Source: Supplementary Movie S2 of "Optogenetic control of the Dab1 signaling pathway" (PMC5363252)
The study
The authors fuse mouse Dab1, an adaptor protein in the Reelin pathway, to Cry2olig, a plant protein domain that clusters in blue light, and to a fluorescent protein (opto-Dab1). They illuminate cultured cells expressing it, all over or in a small spot, and examine signalling and cell behaviour without Reelin.

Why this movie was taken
It belongs to the local illumination experiments in COS7 cells. One live cell expresses opto-Dab1-mCherry; cells in this series were serum-starved for 16 h. Left: confocal mCherry (red, 561 nm), showing where the fusion protein is. Right: bright field of the same field. The white circle marks the spot near the cell edge hit repeatedly by a 488 nm laser. The supplement calls it activation/relaxation; the circle is present in the first frame and absent in the last, but when illumination starts and stops is not stated. Frames are 5 s apart, clock 0 to 795 s. The scale bar is 10 µm in the related figure; not stated for the movie.

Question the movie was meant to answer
Does illuminating one spot change the cell's edge or shape, and if so where and when?

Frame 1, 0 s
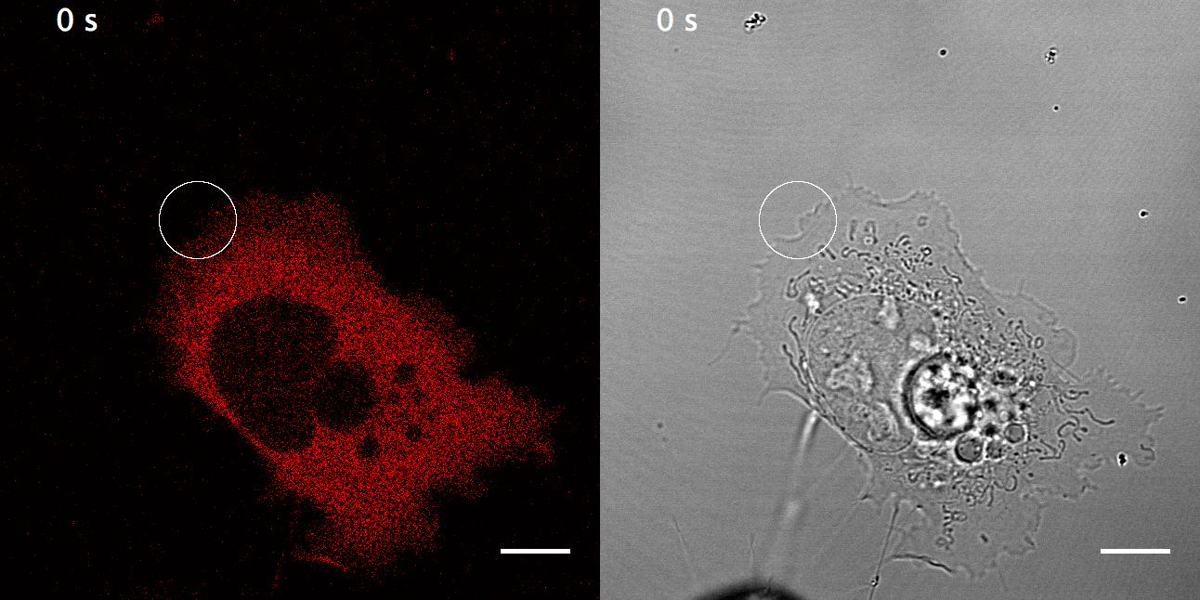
This COS7 fibroblast-like cell carries a switchable version of an adaptor that normally works under Reelin receptors. In neurons, Reelin clusters its receptors and the Dab1 bound to them, so Src-family kinases phosphorylate Dab1 on tyrosines. Phospho-Dab1 then recruits partners such as Crk/CrkL, PI3K and Nck, which can reach Rap1, Rac and actin. Here Cry2olig replaces the ligand: blue light should oligomerise the fusion within seconds, and darkness should let it come apart over minutes. The 561 nm light used to see mCherry should barely excite Cry2. The experiment asks whether clustering Dab1 at one patch of edge is enough to drive local actin remodelling there.

At 0 s opto-Dab1 looks unclustered: its mCherry signal is diffuse through the cytoplasm with no evident puncta, low in the nucleus and in the large vacuole beside it. It fades toward the margin, probably because the lamella is thin rather than depleted. The cell is well spread, with thread-like mitochondria around the nucleus and a scalloped, thin border with a few fine fibres, perhaps retraction fibres. The target circle straddles a concave stretch of this border and lies mostly over bare substrate, leaving room for any protrusion to show.

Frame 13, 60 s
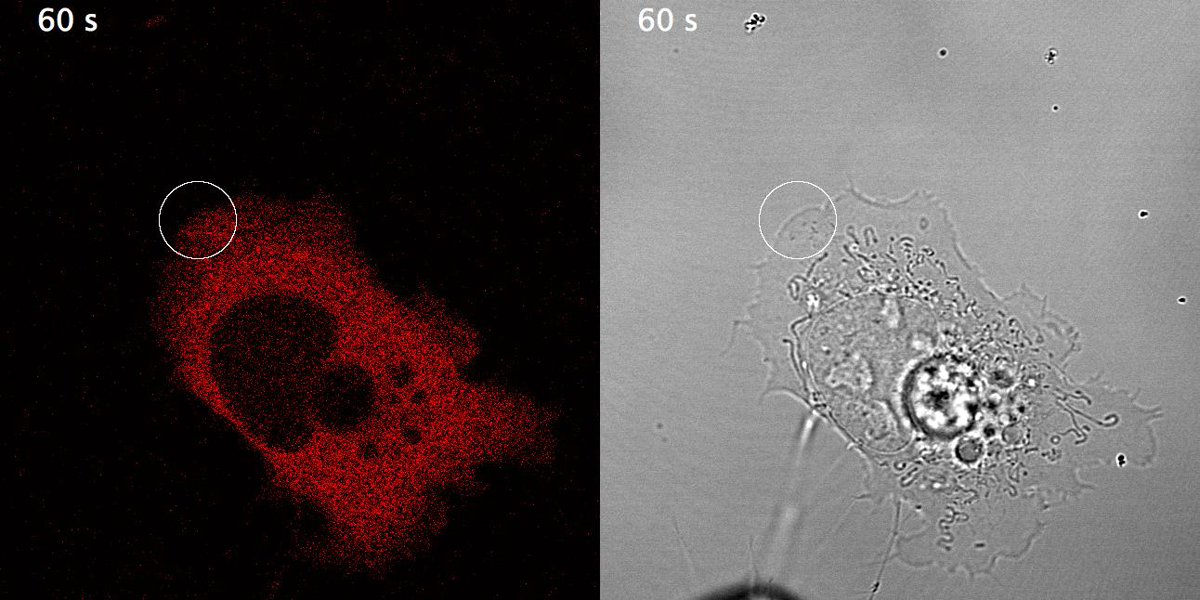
The cell is building a new lamellipodium at the target spot, as expected if clustered Dab1 locally drives actin assembly. The concave edge barely changes for 10 s and starts to smooth by 20 s. It lifts into a ruffle, a dense ridge by 30 s and sharpest near 40 s, then flattens into a convex sheet that fills much of the hollow by 60 s, an advance of perhaps 2-3 µm. Rac-driven Arp2/3 branching is the likely engine, though neither is imaged. Small spots in the new sheet may be vesicles or macropinosomes.

Opto-Dab1 brightens along the ridge, but a folded, thicker edge would also hold more diffuse protein, and no distinct puncta appear, so clustering is unproven. The cell also ruffles without the spot: the opposite flank makes a weaker fold around 40 s, and the dark, mCherry-bright line on the lower margin at 0 s, which I overlooked, was probably another, gone by 10 s. What matters is whether the targeted protrusion persists.

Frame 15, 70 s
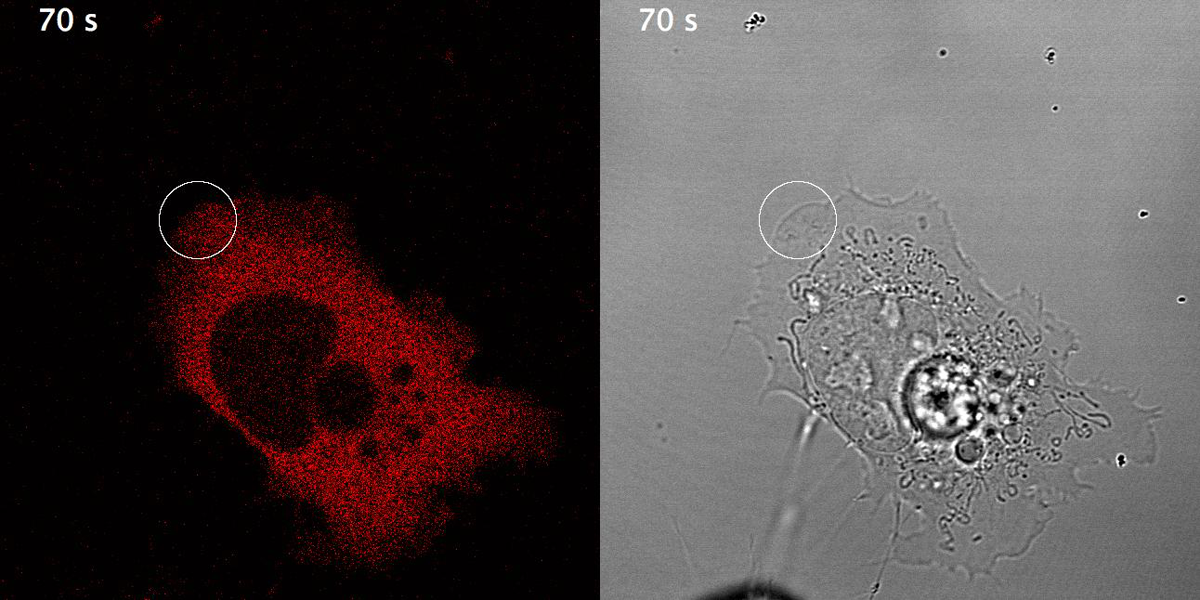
The cell keeps extending its new lamellipodium, so the response at the target spot has outlasted the initial ruffle. Over these 10 s the convex rim moves outward by about 0.5-0.7 µm (if the bar is 10 µm), some 3-4 µm per minute, and becomes a smoother, thinner arc, while the margin just below the spot and the rest of the outline hardly move. The ruffle has probably settled into a flat sheet in which actin assembly at the tip outpaces rearward flow; whether adhesions already hold it down cannot be seen.

The small spots inside the sheet become fainter and fewer. If they were vesicles or macropinosomes, they may have shrunk or left the focal plane, but they could equally have been leftover folds of the ruffle flattening out.

Opto-Dab1 fills the sheet diffusely, with no distinct puncta or clear rim enrichment. It therefore follows the cytoplasm into the protrusion, and clustering remains unproven.

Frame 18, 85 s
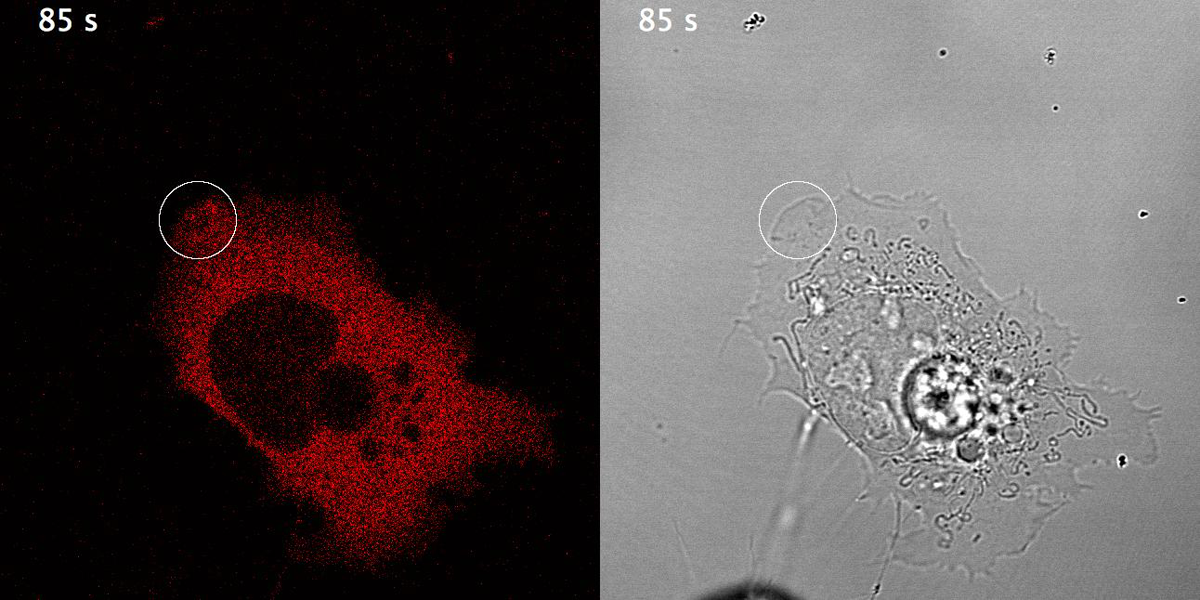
The cell goes on advancing the new lamellipodium at the target: the rim moves out by about 0.7 µm over 15 s (if the bar is 10 µm), close to 3 µm per minute, while the rest of the margin keeps its outline. Actin assembly at the tip is probably still outrunning rearward flow and membrane tension.

Opto-Dab1 also changes. Its signal inside the sheet becomes uneven from about 75 s, and by 85 s it forms bright patches around a darker gap, whereas the cytoplasm elsewhere stays diffuse. Local Cry2olig clustering could produce this, but so could folds or fluid-filled vesicles that exclude the protein, since small dark spots are also visible in the sheet in bright field. Patches that persist and sharpen would favour clusters.

Just inward of the spot, a small round body appears among the mitochondria by 80 s and remains at 85 s, possibly a macropinosome, though a curled mitochondrion or a vesicle moving into focus would look similar.

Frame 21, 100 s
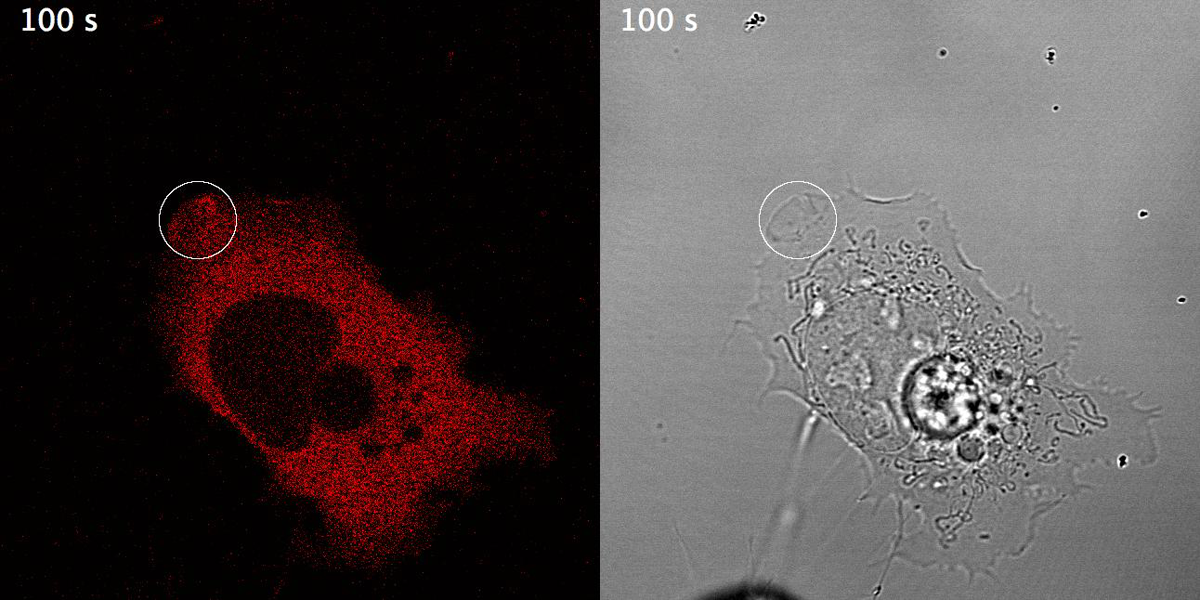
The cell now ruffles beyond the target: the free margin beside the spot, quiet at 85 s, begins to darken by about 95 s and by 100 s carries a crisp curved ridge, with a faint matching line of opto-Dab1. As before, a folded, thicker edge could explain that line without recruitment. Activated Dab1, or Rac signalling downstream of it, may have diffused sideways from the lit patch. But this cell has also ruffled away from the spot, so a spontaneous ruffle remains possible.

Inside the spot, the lamellipodium still gains up to about 0.7 µm on its outer side (if the bar is 10 µm), while fine curved lines replace some of the small spots, suggesting that its surface is folding again. Opto-Dab1 stays brighter there, but its patches rearrange and the dark gap partly fills in. This favours shifting folds or vesicles over stable, growing Cry2olig clusters, though small clusters could be hidden in the noise. The remaining outline barely changes.

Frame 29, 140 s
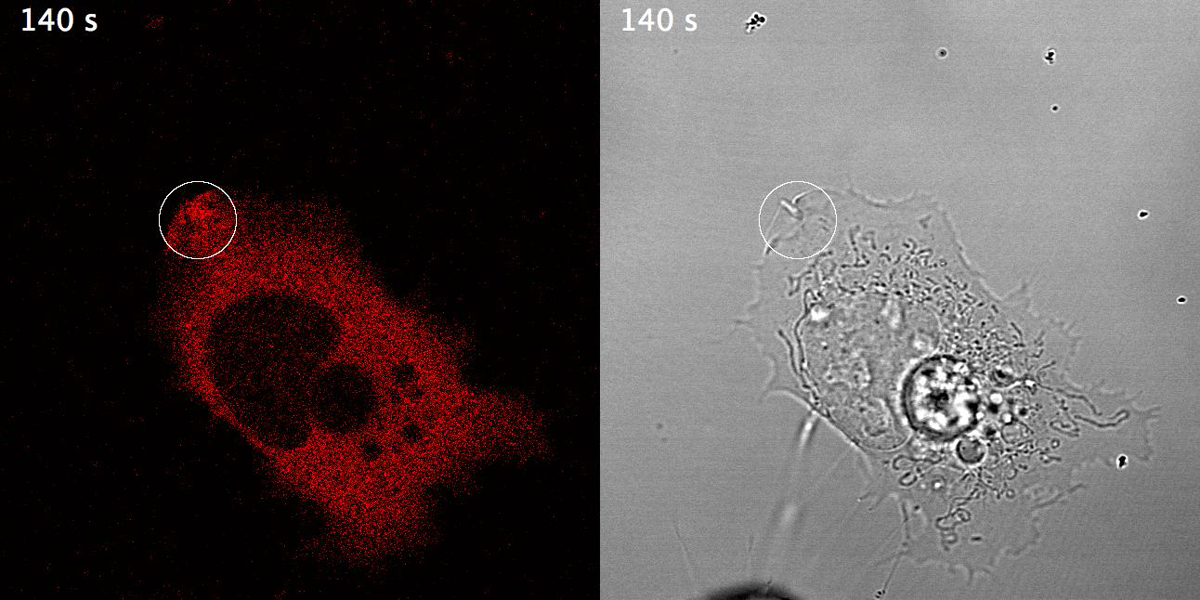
The cell folds the front of its new lamellipodium back and then rebuilds it, so the target spot is cycling through ruffling, retraction and protrusion rather than advancing steadily. The outer rim begins to buckle by 105 s. By 115-120 s it has peeled inward into a sharp, concave ridge, leaving bare substrate where the sheet had been. This suggests the front was poorly anchored, so rearward flow and membrane tension could lift it. From 125 s a fresh sheet spreads beyond the ridge, and by 140 s it is convex again, while the old fold shrinks to a short bar inside it. Actin assembly at the tip was probably still active or restarted quickly.

Opto-Dab1 is brightest along the ridge and then in patches where it collapses, which fits stacked membrane and cytoplasm, though local clustering could add to it. The neighbouring ruffle fades without producing an obvious advance, so sustained remodelling remains concentrated at the target.

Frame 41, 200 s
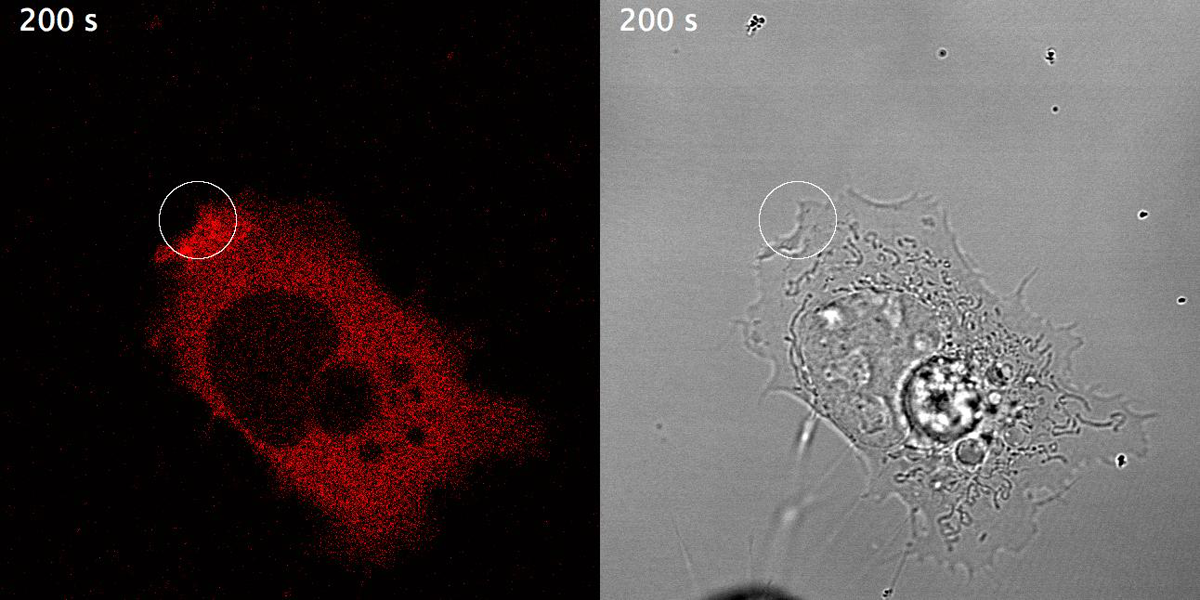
The cell loses the sheet it had just rebuilt, so retraction now outweighs protrusion at the target spot. The convex front buckles by 150 s and draws back as a sharp oblique ridge through 160-170 s. The fold then slides along the margin to just outside the spot by 180 s, leaving a small pointed lobe there. By 200 s the ridge has softened and the edge is concave, much as it started. The circle is still drawn, so this is probably weak adhesion under rearward flow or contraction rather than relaxation in the dark, though the light's timing is unknown.

Opto-Dab1 stays brighter in the remaining sheet than in the adjacent lamella, even as the folds fade in bright field. That makes local enrichment, perhaps by clustering or membrane recruitment, somewhat more plausible, although collapsed, thicker cytoplasm could look the same and no discrete puncta stand out. Elsewhere the margin shows only minor ruffling and a longer thin spike on the opposite flank, while the cell body holds its shape.

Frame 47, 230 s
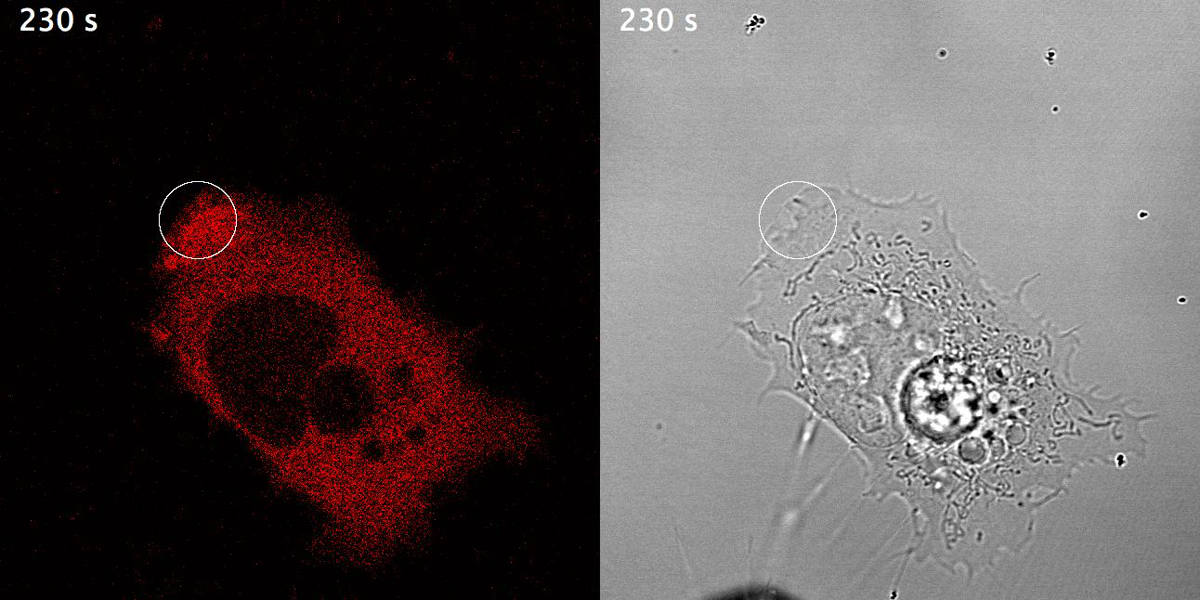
The cell starts a third protrusion at the target spot, so the retraction at 200 s was one phase of a repeating cycle, not an end to the response. The edge stays concave until about 215 s, with a fold along it and into the pointed lobe outside the spot. A thin sheet then spreads outward from about 220 s, and by 230 s it has refilled much of the hollow with a rounded front. Actin assembly probably regains the upper hand as the old fold is absorbed, with Rac signalling still favoured here.

Opto-Dab1 enters this sheet and is brighter there than in the neighbouring lamella, although bright field shows only small spots and faint texture. A thin, flat sheet should look dim if the protein were merely diffuse, so local enrichment gains support, though hidden thickness remains possible.

The flank below also ruffles, sharpest at 220-225 s, and opto-Dab1 brightens there too. Folding alone can therefore raise the signal, and ruffling is not exclusive to the target.

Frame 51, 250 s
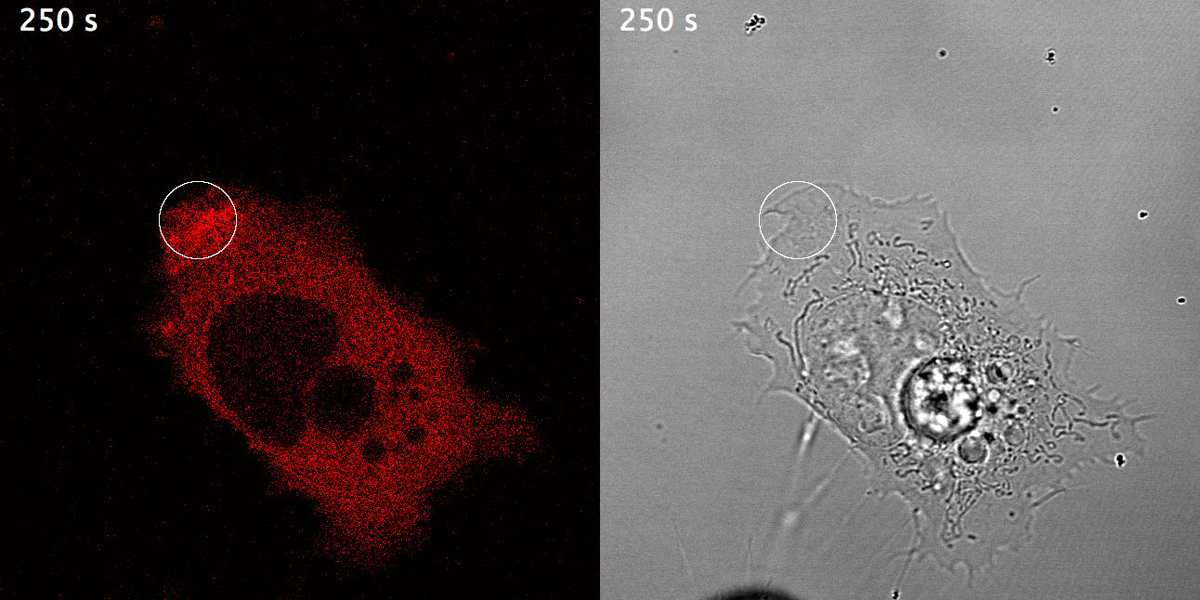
The cell keeps its third lamellipodium while its surface folds and flattens again: the sheet spreads sideways to fill more of the target's outer flank by about 240 s. A curved ridge near its outer side is already hook-shaped at 235-240 s, straightens toward the outer rim by 245 s and weakens at 250 s. Opto-Dab1 still lies on the outer side of that line and the margin does not draw back, so this is a ruffle on the sheet rather than a retracted edge. Actin probably keeps assembling at a front that is still loosely attached, but this fold, unlike the two earlier ones, fades without a collapse over these 20 s.

Opto-Dab1 gathers into an oblique band across the sheet, brightest by 250 s and extending inward where bright field shows little matching ridge. Its peak is about 1.8 times the perinuclear cytoplasm, although the sheet should be thinner. That strengthens the case for local clustering or membrane recruitment, but the band is continuous rather than punctate, and thickness out of the bright-field focus is not excluded.

The ruffle on the flank below fades together with its opto-Dab1 signal, so remodelling is again strongest at the target.

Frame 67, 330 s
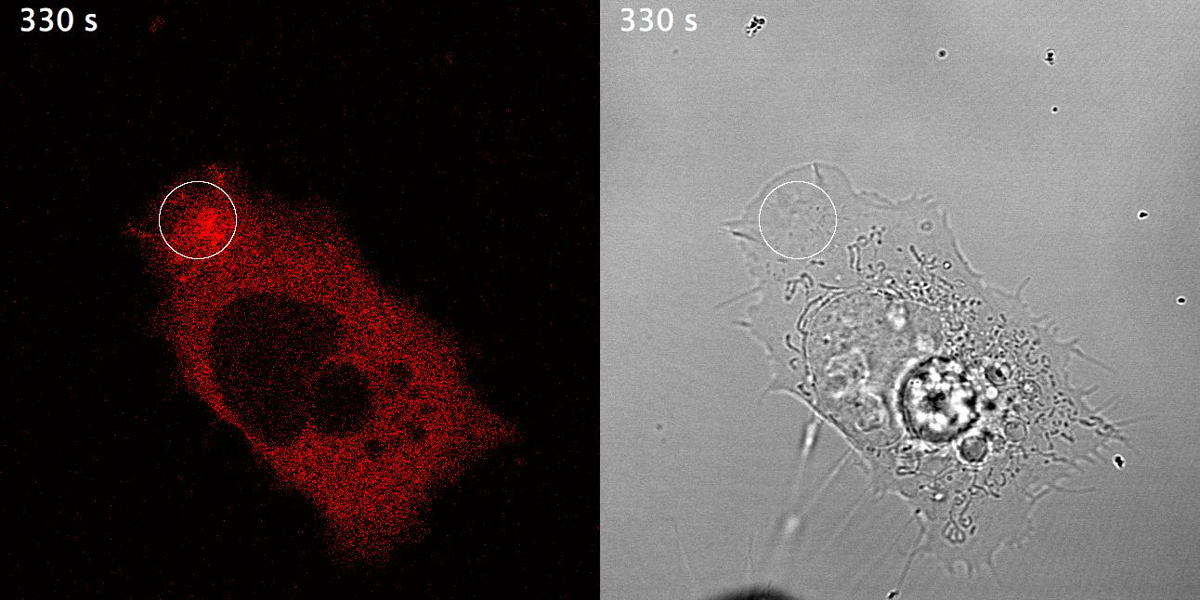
The cell breaks its collapse-and-rebuild cycle: this third lamellipodium survives its fold and spreads past the illuminated patch. The ridge is sharp at 265 s, moves toward the sheet's outer flank and shrinks by 290 s, while the margin keeps advancing. By 305-330 s a broad, flat sheet surrounds the spot, with a pointed tip on its outer flank. Stronger adhesion or more sustained actin assembly probably stabilised it.

Opto-Dab1 goes from a band and scattered patches to one compact patch inside the spot by about 285-305 s, which persists to 330 s at about twice the perinuclear signal while the surrounding new sheet stays dim. Bright field shows only small spots there, no matching ridge. This is the best evidence so far for light-driven clustering or membrane recruitment, although hidden local thickness remains possible. Protrusion beyond the patch suggests that downstream signals, or the actin network itself, spread farther than the clusters.

The tail on the far side of the cell draws in by roughly 2-3.5 µm (if the bar is 10 µm), leaving thin, probable retraction fibres, perhaps a sign of polarisation.

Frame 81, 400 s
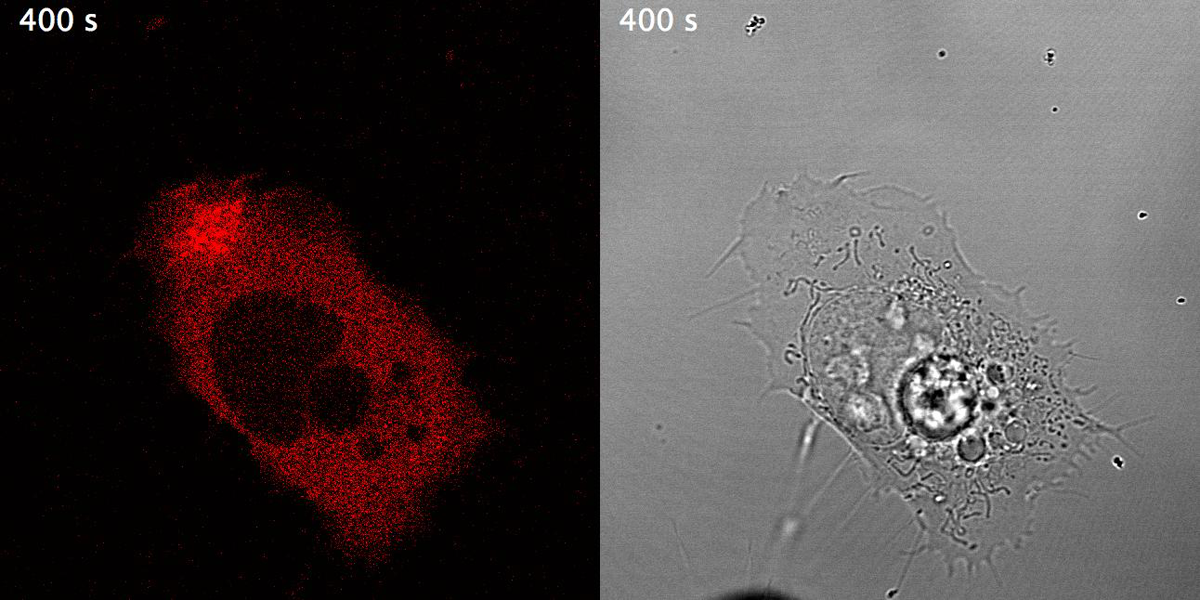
The cell now concentrates opto-Dab1 strongly at the target while its protrusion turns into retraction. The patch seen at 330 s persists, widens and brightens, and by 400 s it is a dense, grainy mass behind the front, about 2.4 times the perinuclear signal. Bright field shows only fine texture there, so folding alone now explains the signal poorly. Light-driven oligomerisation that traps diffusing protein is the likelier cause, though single clusters are unresolved and some local thickness remains possible.

The front gains another 1-2 µm to about 360-375 s, then its outermost rim folds and draws back by 2-3 µm by 400 s (if the bar is 10 µm), with narrow opto-Dab1 streaks along those folds. The neighbouring margin becomes a smoother, thin arc with little opto-Dab1. More clustering therefore does not simply mean more advance; weak adhesion or tension may be limiting. The far tail shortens by another 2-4 µm, which fits the polarisation suggested earlier.

The circle is last drawn at 395 s and gone at 400 s, probably marking the end of illumination. The rim began to retract some 20-30 s before that, so darkness cannot have started the retraction. The patch has not dispersed, as expected if Cry2olig dissociates over minutes.

